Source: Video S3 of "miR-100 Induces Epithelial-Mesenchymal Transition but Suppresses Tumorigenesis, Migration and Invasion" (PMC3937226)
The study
The authors express miR-100 in human mammary epithelial and breast cancer cells and test what it does to epithelial or mesenchymal state, tumor growth, migration and invasion, and which target genes are involved.

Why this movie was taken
It is one of three conditions in a cell motility test. The cells are HMLE-Erbb2: immortalized human mammary epithelial cells (HMLE) expressing the oncogene Erbb2. Here they carry both miR-100 and HOXA1, a gene predicted to be a miR-100 target. The companion movies show HMLE-Erbb2 cells (Video S1) and the same cells with miR-100 alone (Video S2). Cells were seeded at low density, to leave space for movement, on top of a collagen layer in medium without serum or growth factors, incubated overnight, then observed for 24 hours. Single panel, grey transmitted light (looks like phase contrast), no fluorescent marker. Frame interval and scale are not given; no clock or scale bar is printed.

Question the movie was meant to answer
How do individual cells carrying both miR-100 and HOXA1 move on collagen, and how fast?

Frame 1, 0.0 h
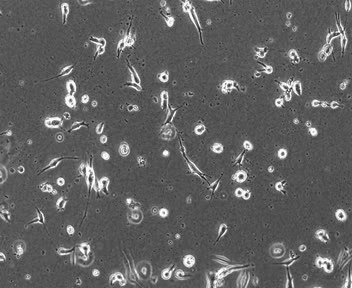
These are human mammary epithelial cells carrying the Erbb2 oncogene, miR-100 and HOXA1, sparsely seeded on collagen. Such cells usually grip collagen through integrins, push out actin-driven protrusions, and pull the body forward with myosin contraction while the rear lets go. Cadherin junctions can hold epithelial neighbours together, whereas mesenchymal cells tend to elongate and move singly. A microRNA silences its target mRNAs, so if miR-100 alters motility by lowering HOXA1, adding HOXA1 back should counter that effect; the test needs the two companion movies. Without serum or added growth factors, movement depends largely on the cells' own signalling, including Erbb2, and on the matrix.

After the overnight incubation, the population is mixed. Many cells have polarized into spindles with one or two long, thin processes, and a few have three arms, a shape that suggests mesenchymal character and traction on a soft matrix. Others remain round and phase-bright, so they are thick and weakly spread: freshly attached, retracted, dividing or dying, which one frame cannot separate. Small refractile bodies are probably debris or dead cells. Cells touch in pairs and small clusters, but no flat, cohesive epithelial islands have formed. Several ringed, blurred cells lie outside the focal plane, probably at another gel depth. Speed and direction cannot yet be judged.

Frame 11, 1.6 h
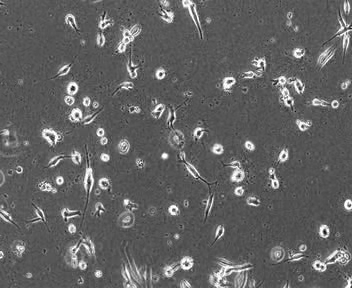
Many of the cells are motile, and they move mainly as individuals: they reshape, let go of neighbours and reattach within an hour or so. Around the long spindle left of centre, the flanking cells pull away and leave it alone, still anchored by long processes at both ends. The angled pair above separates into two cells, showing that these contacts are short-lived, probably because junctions are weak or are overcome by traction.

The long central cell withdraws its upper process while its body stays stretched, as expected when rear adhesions release and myosin contracts. Its small triangular neighbour becomes a spindle and shifts away from it. Rounding can be reversible: an elongated cell near the centre becomes compact, then lengthens again, so not every round cell is dying or dividing. Several bright round cells scarcely move, however, so motility is uneven. The image updates only in steps, so the apparent pauses are not biological, and no reliable speed follows yet.

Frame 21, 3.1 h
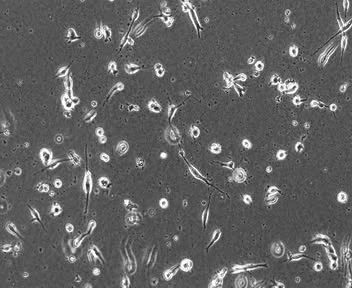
The cells keep cycling between spread and retracted shapes, and they make contacts as readily as they break them. In the upper left group, compact cells lengthen into a long spindle, while the T-shaped cell below the long left spindle's flank pulls in its arms and becomes compact. This two-way change fits a shifting balance between actin-driven protrusion and actomyosin contraction, rather than a stable split into two cell types.

The long central cell trades its forked lower end for one longer process, probably by stabilizing one branch on collagen and withdrawing the other. The left spindle barely travels; its lower process shortens while the upper one holds, so elongation alone does not mean migration.

Separate cells to the right of centre converge into a star-shaped trio, which qualifies the earlier emphasis on separation; whether cadherin holds them is unknown. A bright cell nearby becomes ringed and defocused, probably by changing height on the gel.

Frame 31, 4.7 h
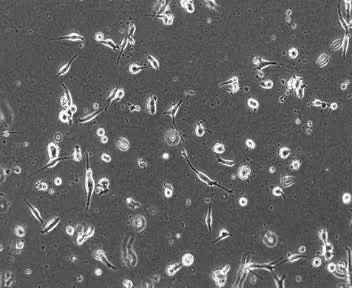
The cells continue to move by rearranging individually, and the contacts they form do not mature into lasting junctions. The star-shaped trio right of centre first stretches into a short chain. A cell then appears to leave it and round up nearby, while those remaining pull into a compact group. Weak cell-cell adhesion or strong traction could explain this, but cadherin is not visible here.

Compact cells are still able to polarize: one at upper left becomes a spindle with a long process, and another at lower left elongates until it nearly meets its neighbour tip to tip.

The long central cell moves its body slightly along its lower process, whose tip extends and then partly withdraws. Its upper end holds, so cell-body movement is not matched by rear release. The left spindle remains almost in place, and many round cells show only the slight drift shared with debris. Motility therefore remains very uneven, and an average speed would hide these differences.

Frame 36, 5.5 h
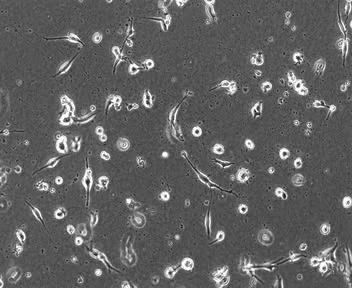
The cells continue to cycle between adhesion, contraction and release, and contacts at the tips of processes break readily. In the tip-to-tip pair at lower left, one spindle appears to collapse into a round cell while its partner sends a longer process into the vacated space. The chain at upper left also splits: its lower cell stays near the neighbouring cluster and its upper members contract into a compact group.

Rounding and spreading run in parallel. A branched cell at upper right retracts, while a round cell below it becomes angular. The three-armed cell above the long central cell elongates into a broad arc as the ringed cell beside it disappears as a separate disc; probably that cell has spread along it, suggesting that some defocused cells are alive and able to re-engage collagen.

The long central cell extends its lower process slightly but barely moves its body, and the left spindle shortens in place. Active protrusion and contraction therefore still produce little travel in these anchored cells.

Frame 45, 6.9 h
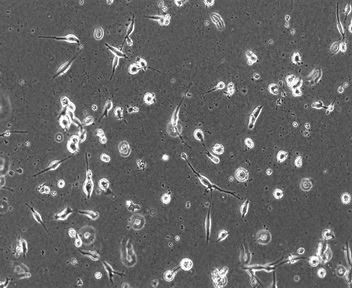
Several compact cells now polarize while others round up, so much of the population still responds to collagen. A round cell near the lower tip of the long central cell becomes a spindle, the angular cell right of centre lengthens, and a round cell above the long cell sends a tail toward its neighbour. Conversely, the lower spindle in the upper right chain collapses into a bright ball, probably through loss of adhesion and contraction.

Contacts also turn over both ways: the joined spindles at lower left separate, whereas the two upper left clusters reconnect through a slender cell. The broad arc resolves into a spindle beside a ringed disc, so the cell I thought had spread probably did so only briefly, or was merely obscured.

The left spindle draws in its lower process as its body shifts slightly that way, leaving a longer upper process that has not released. The long central cell hardly changes, consistent with persistent anchorage.

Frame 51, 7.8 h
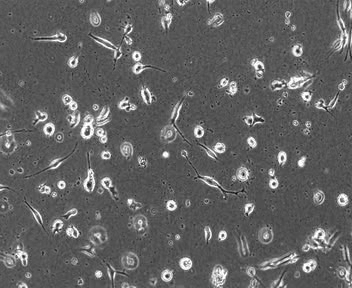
Cell contacts in the upper left clusters turn over again: the slender link between them is lost, the lower cluster draws into a compact mass touching the upper processes of two spindles, and it then loosens as those contacts break. Transient adhesion under traction remains the likeliest explanation. The two bright cells near the bottom centre also lose the thin strand joining them; whether it was a tether or a remnant of division is unclear.

The spindle at far upper left gives clearer evidence of migration: its process advances and its body follows by about half a body length. Just below, another spindle collapses into a ball, leaving a thin strand, probably a retraction fibre. A round cell above the long central cell becomes a spindle, and the one right of centre contracts, then sends out new arms.

The long central cell branches its lower process and shifts its body slightly that way, but its upper end still holds. The ringed disc moves clear of the neighbouring spindle, supporting two separate cells.

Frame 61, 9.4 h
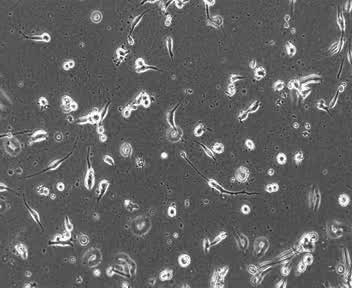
The population now shows both sustained migration and probable cell division. The spindle at far upper left keeps its direction: its process leads and its body follows by a further large fraction of its length, so protrusion and rear release are coupled there. Just below it, the cell I described as collapsing into a ball loses its strand, becomes fully round and is then replaced by two similar, touching cells. That sequence suggests mitotic rounding and division rather than failed adhesion. A similar doublet beyond the long central cell's lower tip could be another division or simply an encounter.

The long central cell resolves its branched lower end into one longer, straight process, probably by keeping the better-anchored branch. Its body advances slightly, stretching the upper process, whose tip still holds: rear release remains limiting.

The upper left clusters join into a chain, then separate again, reinforcing the picture of temporary contacts. The elongated cell right of centre now looks like two cells end to end, so its earlier arms may have belonged to a pair.

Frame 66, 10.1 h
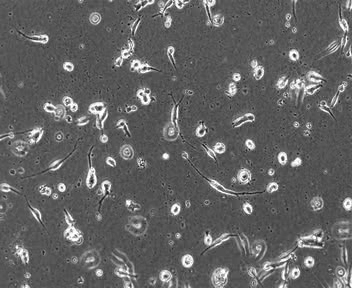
The cells keep alternating between protrusion and contraction, and the division reading at 9.4 h stays open. Both doublets, at far upper left and beyond the long central cell's tip, now appear as single compact bodies. Daughters pressed together or overlapping would look like this, as would a single lobed or blebbing cell, so the outline alone does not decide. The apparent end-to-end pair right of centre likewise becomes one smooth, curved body.

The long central cell extends its lower process to touch that former doublet, and its body slides slightly forward while its upper end still holds. The far upper left migrant lengthens its leading process with little body movement, so its advance is intermittent.

Elsewhere, the cell beside the left spindle grows a long, thin process, and the spindle above the long cell sends one past the ringed disc. The upper left chain breaks again, whereas the lower left trio contracts into a compact mass. A blurred, elongated form near the right edge is replaced by a ringed disc, probably by rounding, suggesting that off-focus cells remain active.

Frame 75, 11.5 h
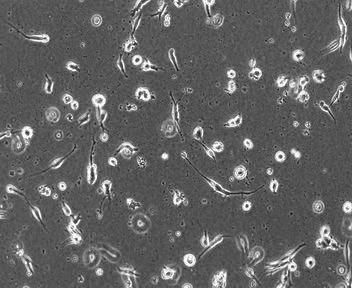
The cells release contacts in several places, and contraction now outweighs spreading in the clusters. The fan-shaped group at upper right breaks into mostly round bodies, and in the lower right chain a compact clump separates from the spindles. At left, two spread cells round into bright balls, probably by losing adhesion and contracting, though mitotic rounding is possible.

Others gain polarity. The compact cell beside the left ringed disc leaves it, travels more than its own length and trails or extends a thin process. A bent cell above the left-hand cells reaches another disc and arches over it; the overlap suggests different heights. The lower left spindles rejoin.

The far upper left migrant lengthens its process again while its body stays put, so rear release now lags. The long central cell loses its brief contact as its neighbour reshapes, and its upper end still holds. Below it, a smooth round cell becomes irregular and knobbly, from blebbing or early death.

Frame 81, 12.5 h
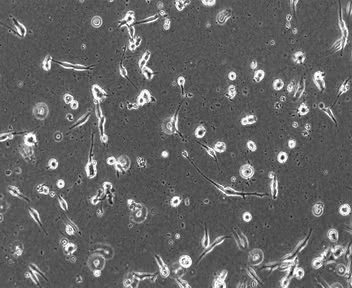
The far upper left migrant now completes the step that had stalled: its body follows the leading process by more than half a body length and its stretched form shortens, so rear release has caught up with protrusion. The long central cell still cannot do this. Its body slides forward and its lower process reaches a neighbour, which elongates, but the anchored upper end only stretches further.

The compact body that replaced the far upper left doublet lengthens into a spindle, which then shows two bodies end to end. No other cell enters it, so this favours two daughters and revives the division reading of 9.4 h.

Off-focus cells are clearly alive. The left ringed disc draws out into a fan with processes, then rounds up again displaced, probably moving at another gel height. Conversely, a short spindle above the long cell's upper neighbour draws up into a ball with one thin process, probably by contraction.

Near the upper left clusters, a round cell is replaced by two smaller touching bodies, which then seem to lengthen; division is plausible, though an encounter is possible. The knobbly cell near the long cell becomes compact and smooth again, so reversible blebbing now fits better than early death. The lower left spindles separate once more.

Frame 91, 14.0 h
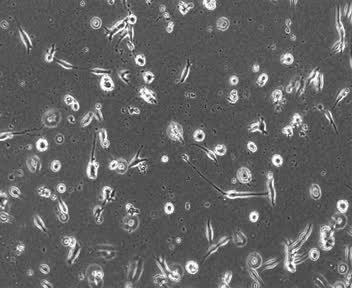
The cells lengthen and retract within about an hour, and the central long cell now appears held at both ends. Its lower process stays in contact with the upright spindle and becomes thicker and straighter as the body slides slightly forward, yet the upper tip still holds. That neighbour contracts, then re-extends past the contact without breaking it, so this junction or shared matrix anchorage is stronger than most here.

Near the upper left clusters, the two touching bodies separate and reshape independently. They are therefore two cells, though division remains unproven. At upper left, the two end-to-end bodies pull apart along a thin strand. They trace back to the cell that rounded by 8.6 h and became a doublet at 9.4 h, so mitosis followed by the daughters spreading apart is now the best reading.

The spindle beside the ringed disc collapses into a broad, granular body with it, while the tailed cell above becomes a spindle and shifts away. The chain at left breaks as its upper cell rounds, whereas cells in the upper left cluster fan out, so contraction no longer dominates every cluster.

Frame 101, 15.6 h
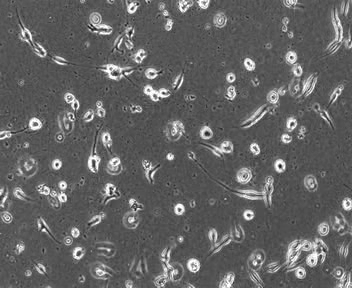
The cells now join end to end in some places and disperse in others, so contacts are still provisional. At far upper left, the migrant lengthens its process away from its neighbours while a compact cell elongates and meets its other end, forming a chain. Further along, a round cell and two spindles gather into one star-shaped body. The fan-shaped upper left cluster, however, breaks into smaller groups.

Compact cells still polarize: the branched cell right of centre becomes a long spindle reaching a ringed cell. At left, a round cell moves about its own length or more to the tip of a long process, by crawling or by being pulled. The spindle near the left ringed disc retracts and then re-forms arms, while the lower right chain contracts into a dense clump.

The long central cell keeps its contact and draws its body closer to the upright spindle. Its upper tip holds fast: it moves only as much as the debris around it.

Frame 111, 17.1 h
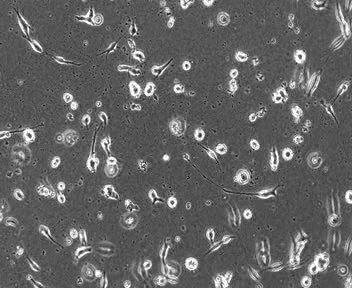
The long central cell loses its lower contact and advances, so the stronger attachment I inferred at 14.0 h was also temporary. The upright spindle shortens and withdraws beyond it. The long cell's body is already well forward when the contact is first seen broken, so which came first is not resolved. Its leading end then forks, but its upper tip still holds and the trailing process lengthens: rear release remains the limit.

The branched spindle right of centre becomes beaded, then collapses into a compact clump beside its former ringed neighbour, leaving small bright bodies behind. Probably contraction overcame adhesion and tore a process; fragmentation of a dying cell is also possible.

The star-shaped upper left group disperses into spindles and compact cells, breaking its link to the far upper left migrant's chain. The forked cell left of centre leaves a granular body, probably debris or a dying cell, and travels more than its own length toward a round cell. Motility therefore persists late, but remains uneven.

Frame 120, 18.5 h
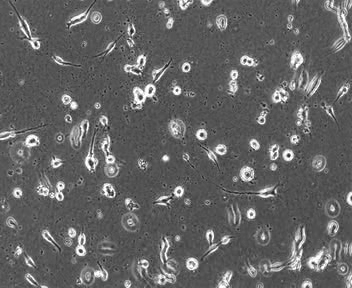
The long central cell finally loses most of its trailing tether. Within a single image step of about 0.8 h, the upper process thins almost to nothing along its middle, leaving a small body and short tail at the old anchor while the rest remains attached to the cell. The tether probably snapped or thinned under tension, rather than its adhesions releasing cleanly; retraction fibres of other migrating cells also break eventually and leave their tip vesicles behind (PMC5674152). The cell body barely advances, so rear anchorage was probably not its only limit.

Others repolarize: the branched cell beside the upper left ringed disc becomes a long spindle and separates from it, and the three-armed cell below centre elongates to touch its round neighbour. At left, the ringed disc lengthens alongside another elongating cell. The far upper left migrant extends its process while the chain behind it breaks.

Conversely, a bent cell at lower left rounds up, and the spindle right of centre contracts into a lobed body. Above it, a round cell gives way to two touching bodies, so division is possible but unproven.

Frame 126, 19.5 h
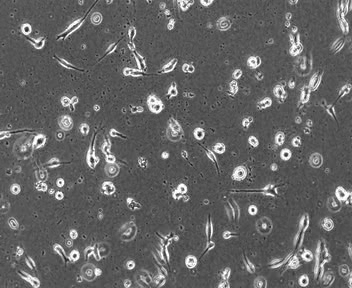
The long central cell's loss of its tether does not set its body free. What remains of the trailing process straightens and shortens toward the body, as expected from myosin contraction, but the body scarcely advances and its leading end becomes more branched. The small body left at the old anchor stays put, consistent with a torn or thinned process. Limited traction or an unsettled front may therefore be slowing the cell.

Contacts remain provisional. The round cell above the nearby spindle draws into a teardrop touching its tip, then lets go and rounds again. The three-armed cell below centre first elongates, then contracts against its round neighbour. In the upper left group, elongating cells link end to end, and a round cell beside them becomes two touching bodies; division or blebbing could explain this.

The far upper left migrant loses its long process and appears to become a bright ball, through detachment or mitotic rounding. Conversely, the dense lower right clump opens into upright spindles and rounded cells, showing that compaction there was reversible.

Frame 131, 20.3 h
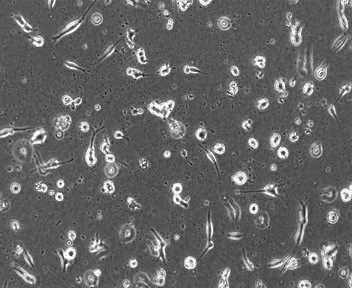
The cells are still switching between rounding and spreading late in the experiment, and the temporary links come apart again. In the upper left group, the end-to-end chain breaks into compact bodies, as expected if contraction overcomes weak adhesion. Just below, a bright clump and its angular neighbour gather into one larger cluster touching a ringed cell.

The far upper left ball elongates beside its neighbour, so its rounding was not terminal; mitosis remains possible, but two daughters are not clearly resolved. One body of the doublet beside the broken chain sends out a tapered process, making simple blebbing less likely there. At upper right, a ringed, off-focus cell appears to stretch into a spindle while neighbouring spindles round up.

The long central cell draws in more of its trailing process with almost no body advance, so shortening its rear still does not produce travel. The newly opened upright spindles at lower right collapse into a clump again, while the long spindle beside them extends its upper end and parts from the group.

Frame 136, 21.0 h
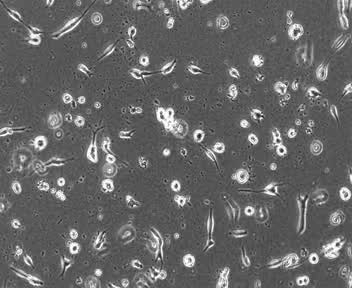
The cells still rebuild polarity and links late in the experiment, while others contract. At far upper left, the recently elongated cell sends out a long new process and its other end joins its neighbour, so this pair has kept the ability to respread. In the broken upper left chain, two compact bodies lengthen and reconnect through a thin process while a third rounds up. The small spindle to their left shifts forward as it shortens, as expected when rear release keeps pace with contraction.

The bright cluster below draws into rounded lobes against its ringed neighbour, and an angular cell at left becomes a ball, by contraction or mitotic rounding.

The long central cell extends its front slightly, yet its body barely advances and its trailing process shortens only a little. The remnant at its old anchor loses its tail and compacts, fitting a severed fragment. The upright spindle withdraws its lower end and broadens its upper end, probably turning its protrusion that way.

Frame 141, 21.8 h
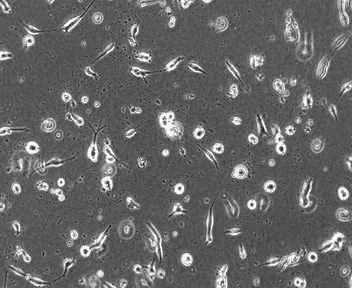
The long central cell, followed since the start, gives up its polarity: it withdraws its branched front and trailing process and becomes a bright ball where its body stood, through lost adhesion, contraction or mitotic rounding. After losing its tether it had hardly travelled, so rounding ends its run rather than freeing it. The small remnant at its old anchor stays behind.

Its upright neighbour pulls up its lower end and curls against a ringed cell; here rear release accompanies a real shift of the body. A separate upright spindle below the anchor loses its forked lower end and becomes smooth, without travelling far. Across the field, few positions change as much as shapes do.

Others respread: a compact cell below the upper left chain's right-hand neighbours probably becomes an upright spindle, another above it lengthens, and the knobbly cell below centre flattens into a triangle. At far upper left, the newly formed link breaks, leaving a two-ended spindle beside a rounded cell. The spindle's process now nearly meets the large neighbouring spindle, which has shortened and moved away, so one contact may replace another.

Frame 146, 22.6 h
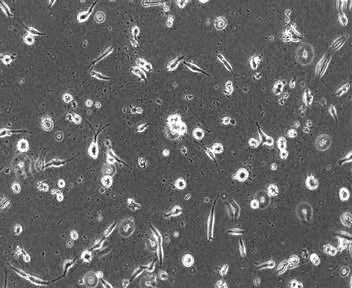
The cells remake links in some places and contract in others, and the contact predicted at 21.8 h does not form. At far upper left, the large spindle draws up into a rounded body with one tail and moves away as its neighbour's process shortens. In the upper left chain, the left-hand cell withdraws its thin process and packs against the cell above it, while its former partner now meets the spindle on its other side. At lower left, several spindles and a round cell line up almost end to end. Adhesions therefore remain exchangeable, though whether cadherin is involved is unknown.

In the bright central cluster, the lobes spread over or engulf much of the ringed neighbour's outline, probably by climbing onto it. At right, the long upright cell becomes a bright ball parted from its ringed companion, by contraction or mitotic rounding. The lower right clump loosens into separate, mostly rounded cells. The image refreshes only once here, so the order of these changes is unknown.

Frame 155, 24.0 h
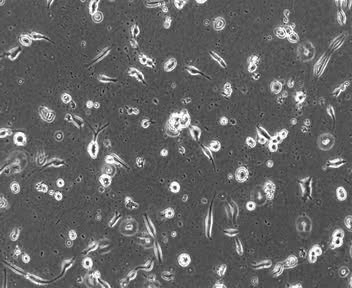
The cells end the recording still able to respread, as rounding, polarization and contact exchange continue to 24 h. At right, a bright ball with short spikes flattens into a single four-cornered cell. No daughters are resolved, so its rounding was more probably reversible contraction than mitosis. The former long central cell does not recover this way: its ball becomes lobed and granular, as in blebbing or early death. Beside the bright central cluster, a round cell tapers into a teardrop linking the cluster to the spindle below. Far upper left, a compact cell lengthens and shifts toward its neighbours.

Other cells let go. The upper left chain breaks as one spindle becomes oval, the lower left line separates, and the upper right fan contracts into rounded bodies. Right of centre, by contrast, several round cells gather against a spindle.

The image updates only once here, so rates within the interval are unreadable. Overall, these cells show persistent but uneven motility, with much reshaping for little travel. Whether HOXA1 counters miR-100 requires tracked speeds from all three conditions.

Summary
These Erbb2-driven mammary cells move by protruding, gripping collagen, contracting and releasing, probably through actin, integrins and myosin, and these steps are often poorly coupled. From 0 h, spindles lie among round, weakly spread cells. Contacts form and break throughout, and no cohesive epithelial island appears by 24 h. The far upper left migrant advances in bursts (7.8–9.4 h, 12.5 h), when its rear catches up with its front.

The long central cell stays anchored at its rear until its tether thins or tears between 17.1 and 17.9 h. Its small steps add up: by 19.5 h its body has travelled about six round-cell diameters, more than its initial stretched length. It then rounds into a ball at 21.8 h and looks lobed and granular by 24 h. The left spindle also creeps about a body length toward its upper process between 6.9 and 24 h. Debris nearby barely shifts, so both movements are real. Many round cells scarcely travel, whereas others repolarize, even at 24 h.

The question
The movie answers partly. It clearly shows how the cells move: mainly singly, with elongated shapes, intermittent steps, repeated rounding and temporary contacts. Nearly stationary round cells show how uneven motility is. Speed can only be given in cell lengths over labelled time: scale is missing, and only 31 separate images, about 0.8 h apart, cover the 24 h.

The companions add a comparison, if all three span the same time. From one image to the next, the cell pattern here correlates at 0.78, close to HMLE-Erbb2 cells (0.80), whereas cells with miR-100 alone change much less (0.93) and many of their groups stay compact and in place. That fits HOXA1 restoring movement and reshaping, as it partly does against the related miR-99a in MCF7 cells (PMC4741726). But this measure mixes shape with travel, and each condition is one field; tracked speeds from replicates, with expression confirmed, are still needed.

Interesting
1. The long cell leaves a small body at its old anchor (from 17.9 h), probably a severed process. Rear adhesions may outlast the tether's strength. I am fairly sure of the remnant, less of its cause. Membrane and paxillin reporters, with myosin or calpain inhibition, would test this.

2. Rounding has several meanings. At far upper left, one cell rounds (8.6 h), becomes a doublet (9.4 h) and yields two spindles that separate by 14.0 h, so division is likely. Other rounded cells respread without resolved daughters (24.0 h), suggesting reversible contraction. Histone and death reporters would separate mitosis, contraction and apoptosis.

3. Ringed, off-focus cells can extend processes and round again (12.5 h), and a bright cluster covers one at 22.6–24.0 h. They may be at another gel height; climbing or cell-in-cell engulfment is possible but speculative. Confocal stacks of mixed, differently labelled cells would decide.

